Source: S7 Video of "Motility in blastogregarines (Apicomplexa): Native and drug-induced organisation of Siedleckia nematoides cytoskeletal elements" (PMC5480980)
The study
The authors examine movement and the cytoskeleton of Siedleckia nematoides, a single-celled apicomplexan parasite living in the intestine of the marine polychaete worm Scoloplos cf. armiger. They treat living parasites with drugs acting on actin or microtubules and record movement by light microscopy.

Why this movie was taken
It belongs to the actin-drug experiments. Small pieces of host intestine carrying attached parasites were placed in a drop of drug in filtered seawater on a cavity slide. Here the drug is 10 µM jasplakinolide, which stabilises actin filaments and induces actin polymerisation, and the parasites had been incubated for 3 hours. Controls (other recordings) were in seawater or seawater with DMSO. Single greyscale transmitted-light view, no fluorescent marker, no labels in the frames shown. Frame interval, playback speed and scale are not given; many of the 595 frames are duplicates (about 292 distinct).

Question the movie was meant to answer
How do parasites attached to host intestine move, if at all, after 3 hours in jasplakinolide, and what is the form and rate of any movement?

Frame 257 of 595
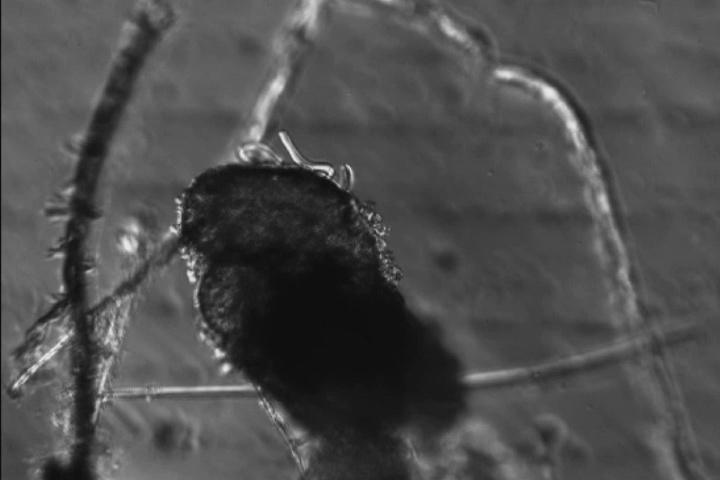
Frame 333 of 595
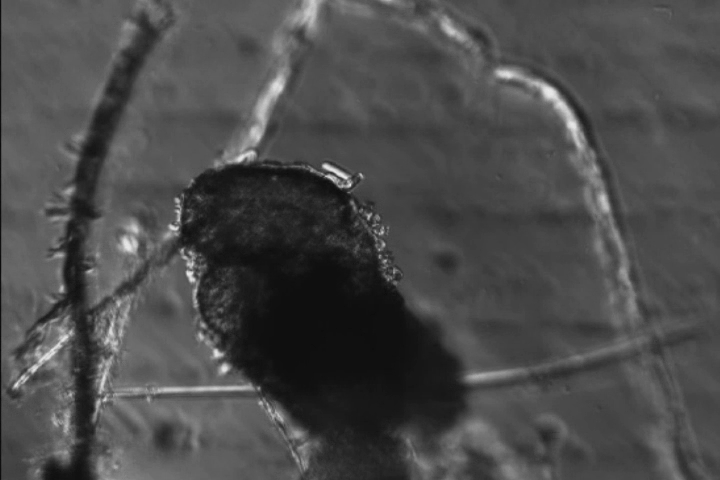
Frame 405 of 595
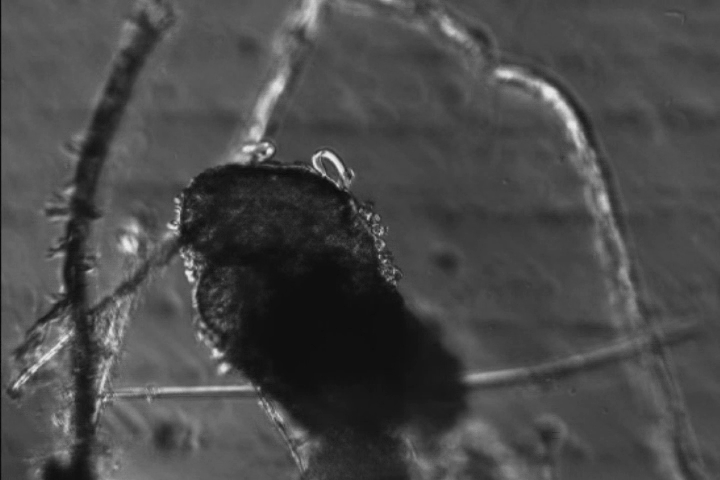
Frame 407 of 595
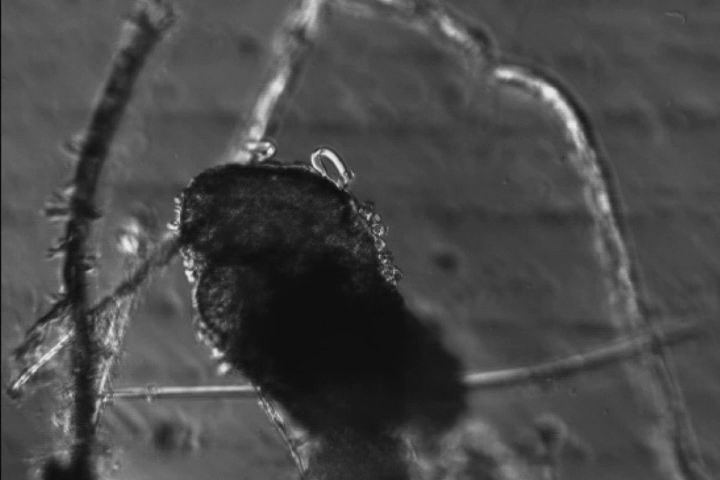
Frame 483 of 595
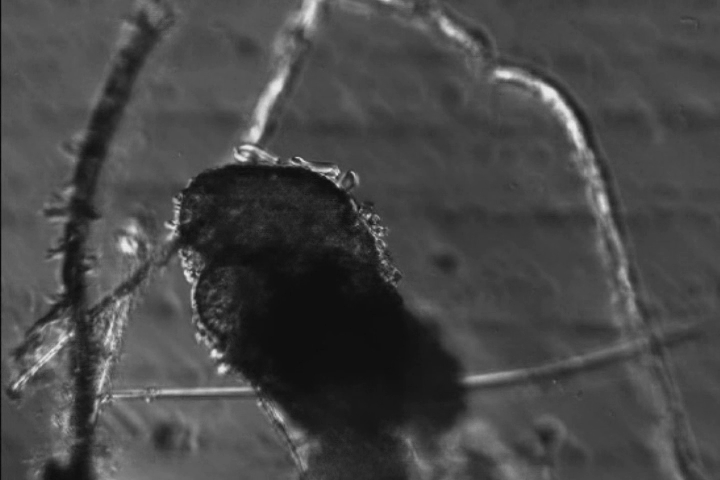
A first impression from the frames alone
The beat is an orbit and not back-and-forth flexing: over the top by uncurling, back through the line of sight. Seen: in each cycle the raised loop opens to a hook, the limb stands up and falls toward the neighbour (238-272, 425-476). It folds to a hairpin (306-333, 507-527), turns end-on, reaches over the opposite flank (357, 561), then comes back foreshortened and rises as a loop (391-408, 578-595). The outward and return paths differ, and the order is never reversed in the cycles shown (an earlier pass is at 24-187). Inference: contraction probably travels round the circumference in one fixed direction as well as along the body, giving a non-reciprocal, cilium-like stroke. Such a stroke could stir gut fluid over the feeding cell or resist being swept away, but no fluid movement is visible here. A consistent direction across cells would suggest a chiral pellicle.

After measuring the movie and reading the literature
Drugged gut parasite beats in one-way loop
In one recording made after three hours in an actin-stabilising drug, two of two measured Siedleckia parasites repeated their stroke in a fixed order that does not run backwards; what drives it was not tested.

What could not be tested comes first. The movie has one viewing angle and no depth, so a three-dimensional orbit, its handedness and a contraction running round the body remain inferences.

What can be seen is solid. The shoulder parasite, a flattened single cell fixed by its front end to the gut wall, repeats the same series of shapes in three of three cycles, the last incomplete. A loop grows near the wall and opens towards the free end. The limb stands up and falls left, folds into a hairpin, shortens to an end-on spot, reaches over the right flank and returns under the next loop. The tip passes left 33-38 pixels higher than it passes right near the middle of the path, less (13-26) towards the right, and the path turns the same way each time. I then asked whether each stretch of movie resembles the rest better forwards or backwards. Forwards won in at least 51 of 54 windows at the shortest length and in all longer ones, for two of two cells. An artificial back-and-forth movie gave no preference. An earlier, cruder version favoured backwards in four of five shoulder windows, because windows could match themselves.

One-way order does not require contraction round the circumference. The authors describe waves that start behind the attachment and run to the free end, with twisting. A travelling bend is already one-way, and twisting can swing the limb through the line of sight. I think this is the likeliest cause, though I made no curvature map. The neighbouring cell goes over the top in the opposite direction on screen, so two cells give no support for a shared hand.

Other movies are mixed. In seawater one of two cells clearly has one-way order and the other only weakly; the early high-dose jasplakinolide movie is inconclusive. A single colchicine-treated cell retraces its path. It shows the test can come out negative, but without that cell's earlier behaviour it does not show that microtubule loss abolishes the stroke.

The paper reports waves, twisting and beat rates, not stroke order or tip path. It cites this movie for 'spasmodic and irregular' side-to-side bending, which does not describe the two cells measured, with repeats of about 202 and 219 file frames. Other cells may have behaved differently. Similar bending and coiling is known in Selenidium. This is a modest, measured addition to known motility. Focus stacks of many cells would decide whether handedness exists.

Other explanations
1) Contraction rotating round the circumference with a fixed hand (reader's idea): about 15%. For: same projected sense in 3 of 3 cycles of 1 cell, with end-on passes. Against: not needed, since a base-to-tip wave already breaks time symmetry. The neighbour goes over the top left to right in 2 of 2 passes seen (196-230, 412-446), opposite to the shoulder cell, so there is 0 evidence for a common hand in 2 cells. It does not refute one, as cells facing opposite ways give opposite projected senses.
2) Side-to-side flexing that retraces itself: under 3% for the 2 cells of S7. The synthetic control and S5 show the test can find retracing.
3) A planar travelling bend with little twist: about 8%. Against: end-on passes and face-to-edge changes; no depth data to exclude it.
4) Passive movement by current or drift: under 3%; static background, two different periods, active shape change.
5) Tip confused with the third small cell: about 3%; could affect parts of the return stroke, not the over-the-top pass or hairpin.
6) Drug-made stroke: unlikely, as 1 of 2 seawater cells has the same one-way order, though tip paths were not digitised there.
Stirring or anchoring function: untested, no flow visible.

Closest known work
Nearest, opened: PMC5480980 (source). Same: travelling wave plus twisting in attached cells. Left as new: measured one-way order and open projected tip path in S7, and its regularity against the paper's 'irregular, side to side'.
Opened at motility passages: PMC5669490, Selenidium species bend, twist, coil, roll and swing; coiling in one 'also involved some helical twisting'. Same kind of motion; stroke order not found in the passages read; no drug in them.
Not opened, abstracts only: PMC12517402 (Tetrahymena ciliary tip makes a semicircular counter-clockwise rotation) and PMC7617974 (persistent nonplanar flagellar beat in Chlamydomonas). Similar rotary or nonplanar beats, but in true cilia and flagella.
Searches 26-28, 33-35, 38 found no measured stroke cycle or handedness for a blastogregarine or archigregarine; titles and abstracts of open papers only.

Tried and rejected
Plain reversal matching favoured the reversed direction in 4 of 5 shoulder windows; rejected because windows could match their own reversal, and replaced by a check. S6 and the right S1 cell gave little asymmetry and are kept as weak or inconclusive, not as support. Common handedness: neighbour and shoulder go opposite ways on screen, uninformative without facing direction. Beats per second not computed: no clock in S7. The background region showed only slow brightness and compression change, no beat. S8 untested because of scene cuts.

